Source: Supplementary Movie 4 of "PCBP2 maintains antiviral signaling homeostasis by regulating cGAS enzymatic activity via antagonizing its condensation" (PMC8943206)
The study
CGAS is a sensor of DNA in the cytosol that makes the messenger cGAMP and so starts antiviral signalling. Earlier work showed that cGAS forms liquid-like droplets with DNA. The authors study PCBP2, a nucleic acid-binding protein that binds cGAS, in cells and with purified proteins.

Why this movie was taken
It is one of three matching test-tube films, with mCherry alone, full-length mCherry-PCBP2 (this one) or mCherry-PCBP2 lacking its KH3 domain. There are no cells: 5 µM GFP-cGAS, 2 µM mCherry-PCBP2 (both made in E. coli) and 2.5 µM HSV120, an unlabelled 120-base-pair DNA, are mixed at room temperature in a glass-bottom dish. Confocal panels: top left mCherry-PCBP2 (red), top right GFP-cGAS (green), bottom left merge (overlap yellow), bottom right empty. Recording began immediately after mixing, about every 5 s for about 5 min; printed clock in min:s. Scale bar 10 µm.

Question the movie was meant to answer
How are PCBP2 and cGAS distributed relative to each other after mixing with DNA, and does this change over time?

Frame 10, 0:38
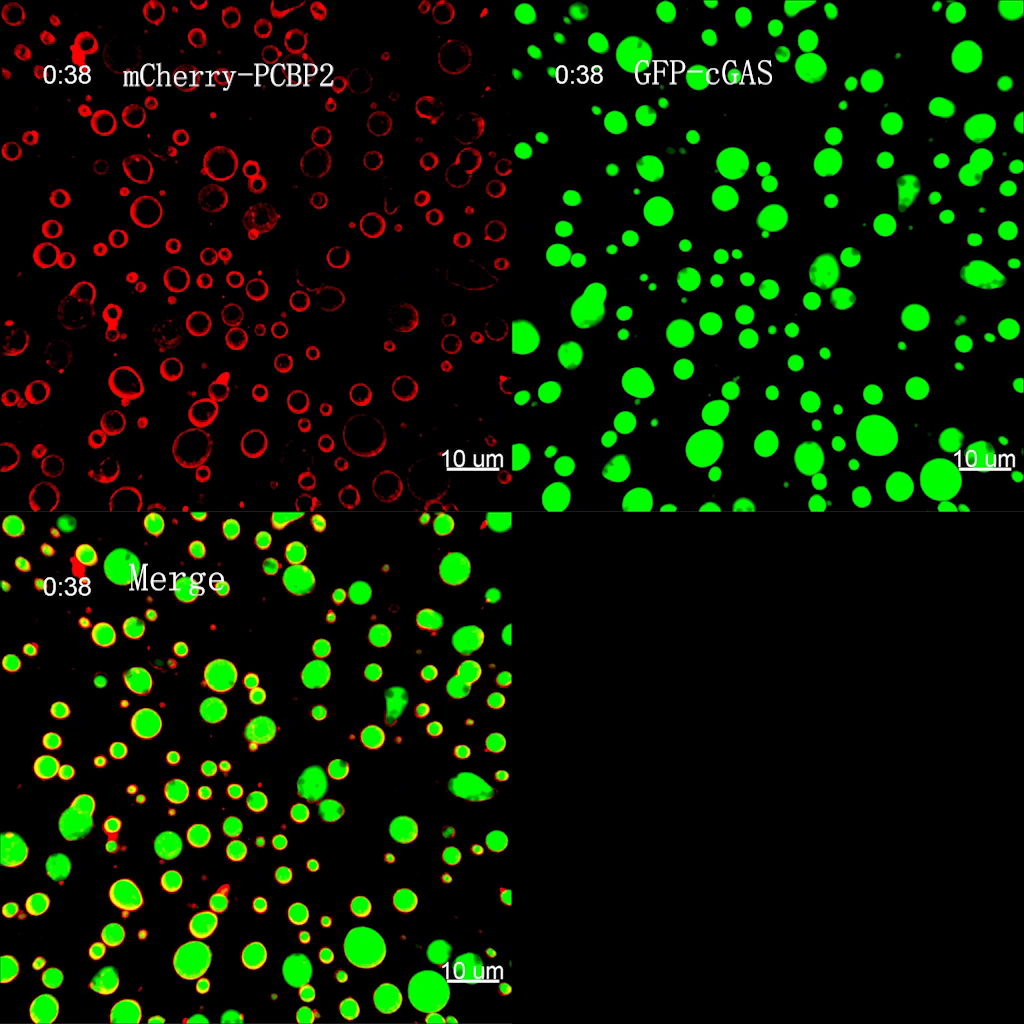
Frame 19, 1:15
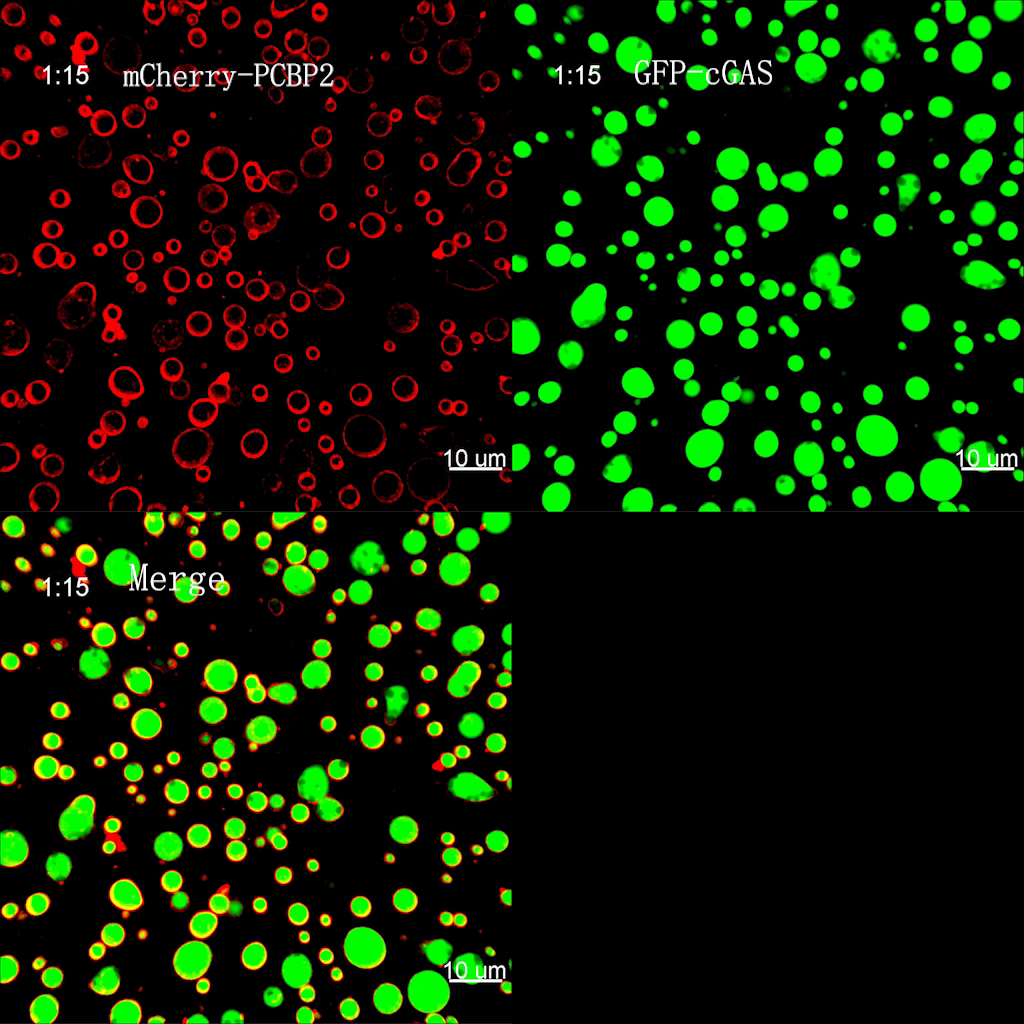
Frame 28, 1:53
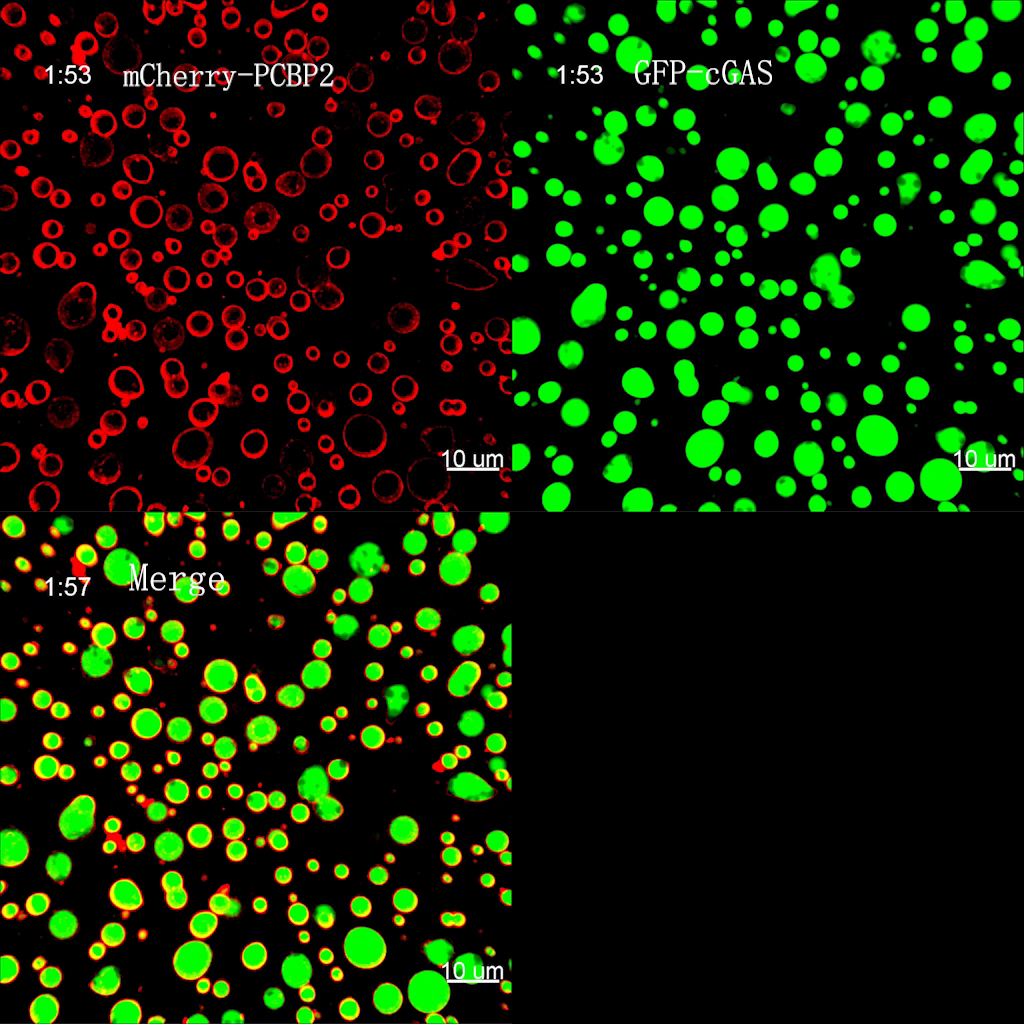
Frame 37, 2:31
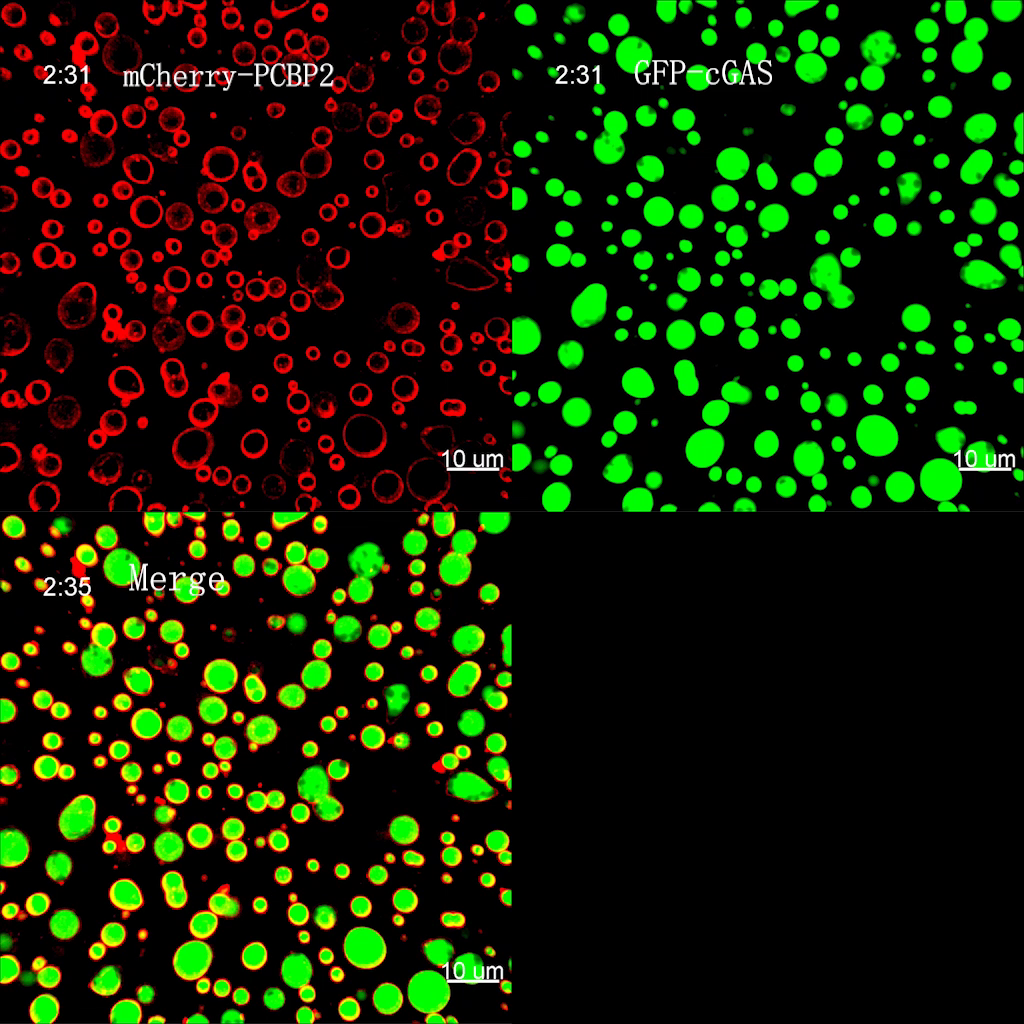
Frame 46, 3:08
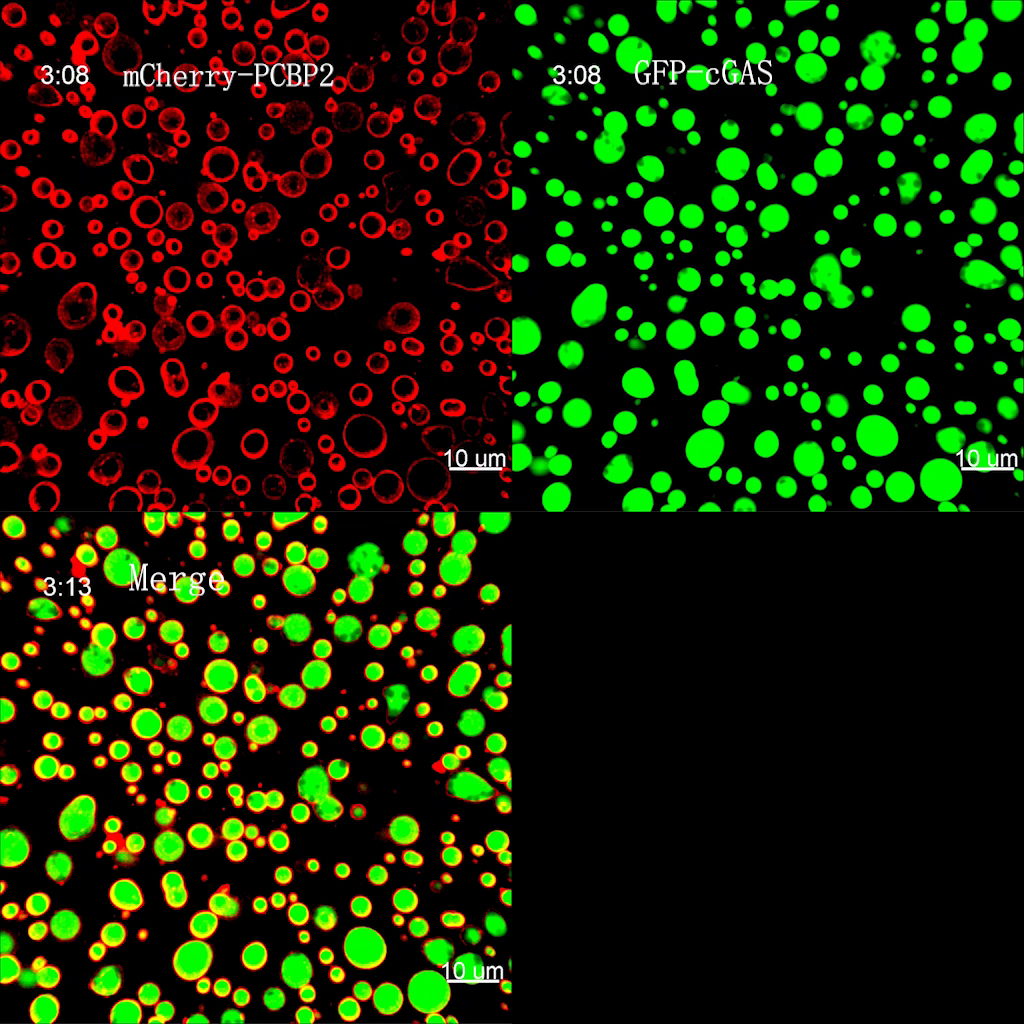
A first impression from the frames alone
Ringed droplets crowd and touch for minutes with few mergers. Seen: many ringed neighbours sit in contact to the end, while only a few pairs become continuous. The notes report much smaller droplets here than in both companion films. Coats can stabilise condensates against coalescence, as MEG-3 clusters do on PGL-3 droplets (notes). Inference: PCBP2 may act like a Pickering agent or surfactant, keeping droplets small and raising surface area per cGAS. Small droplets could also reflect weaker condensation, and apparent contacts in one plane may not be real contacts.

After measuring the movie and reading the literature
Do PCBP2-ringed droplets resist merging? Not settled
Small cGAS-DNA droplets ringed by PCBP2 often sit side by side without joining, but they are stuck in place and packed no tighter than chance, and the three films disagree on whether the ring itself hinders merging.

The decisive tests, forced contact and z-stacks, do not exist here, and the tests that could be run on the films disagree. So whether the PCBP2 coat hinders merging cannot be told.

What is seen: cGAS-DNA droplets wear a red PCBP2 rim and often sit side by side unmerged. At five minutes 78 of 113 close pairs are separate, and red fills 74 of those 78 gaps. Droplets are about half the diameter of those with mCherry alone.

Three results say no merger block is needed. The droplets are fixed: 86 followed droplets moved a median 0.09 micrometre, so a pair just short of touching has no way to close the gap. The field fills by arrivals, 117 becoming 234, and close pairs are as many as random placement gives, 71 against 52-95. And close pairs join no more slowly than in the controls: 20 joins in 174 pair-minutes, against 17 in 205, a ratio of 1.39 with limits 0.69-2.82. Counting only lasting joins away from printed text gives the same answer.

Two results lean the reader's way. A droplet landing beside an older one is less often continuous with it when first seen: 19 of 73 against 8 of 14 in pooled controls, or 10 of 48 against 8 of 12 at a stricter brightness cut (p 0.029 and 0.004); within 0.6 micrometre p is 0.16 and 0.045. And fewer close pairs are continuous at the end, 35 of 113 against 78 of 136, though with size-matched droplets this weakens to p 0.06-0.13. The control counts are small, and a coat of finite thickness by itself leaves a green gap between touching droplets.

The simplest explanation remains weaker condensation with settling onto glass. Covered area is a third of the control at the first frame, and the paper's titrations show condensate nearly vanishing with more PCBP2 and more cGAS needed to form it. A pure merger block would not remove condensate. A coat that does both, as simulated surfactant clients do, is a serious second.

The paper reports the rim and smaller size and links them, but the text searched has no merger analysis. The nearest known result is engineered surfactant proteins that coat condensates, slow fusion and leave droplets touching unfused. Only the extension to a natural cGAS inhibitor would be new, and it is untested. Total condensate volume from z-stacks and tweezers-driven fusion of size-matched pairs would settle it.

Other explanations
1) PCBP2 coat also delays coalescence, Pickering- or surfactant-like, on top of weaker condensation (about 35%). For: ring, red-filled seams (74 of 78), landing test and end-state count; known behaviour of engineered surfactants. Against: join rate ratio 1.39 (0.69-2.82), masked joins equal, size-matched end state not significant (p 0.06-0.13), and ringed pairs do join and fill their necks (event 12 in the a check gallery). The landing test rests on only 10-14 control pairs at <=1 um, its landings are partly out of focus, and a coat of finite thickness itself puts a green gap between touching droplets.
2) Optical artefact: one plane, saturated green, coat blur bridging real gaps (about 10%). For: some neighbours are out of focus. Against: necks and gaps are resolved in many in-focus pairs.
Caveat for all: control films hold only 8 distinct images of 72, and dKH3 has a large focus/brightness jump between frames 11 and 12.

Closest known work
PMC12424167 (opened), nearest: engineered amphiphilic proteins coat RGG condensates, lower interfacial tension, slow fusion, reduce size and, at >5 uM, leave droplets in contact for long without fusing. Same: coat, small size, touching unmerged droplets. Differs: designed proteins, measured fusion and tension. Left as new: only that a natural cGAS inhibitor might do this, which is not established here.
PMC8758715 (opened): commentary on MEG-3 Pickering clusters on PGL-3.
PMC8316449 (opened): simulated surfactant clients both hinder phase separation and let touching droplets coexist.
PMC9417938 (opened): cGAS-DNA droplets fuse early, gel over hours; no coat.
PMC8943206 (source, opened): ring and smaller size, no merger test.
TREX1 shells on cGAS condensates: recalled only, not found.

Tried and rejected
1) Joins from every distinct frame of the main film (51 joins, 24 splits): rejected; of the 16 events shown in the gallery several are scale-bar or title text. Replaced by masked, lasting joins. The unmasked rate still contains such text and is kept only beside the masked one.
2) Frame-by-frame comparison with companions: rejected, 8 distinct images each.
3) Adhesion of coated droplets into rows: rejected for this film, spacing at chance.
4) Drift as cause: none, -0.1 px.
5) My first verdict, 'not supported': withdrawn after the landing test went the reader's way.
6) Neck width between films: no conclusion, watershed treats large irregular bodies differently.

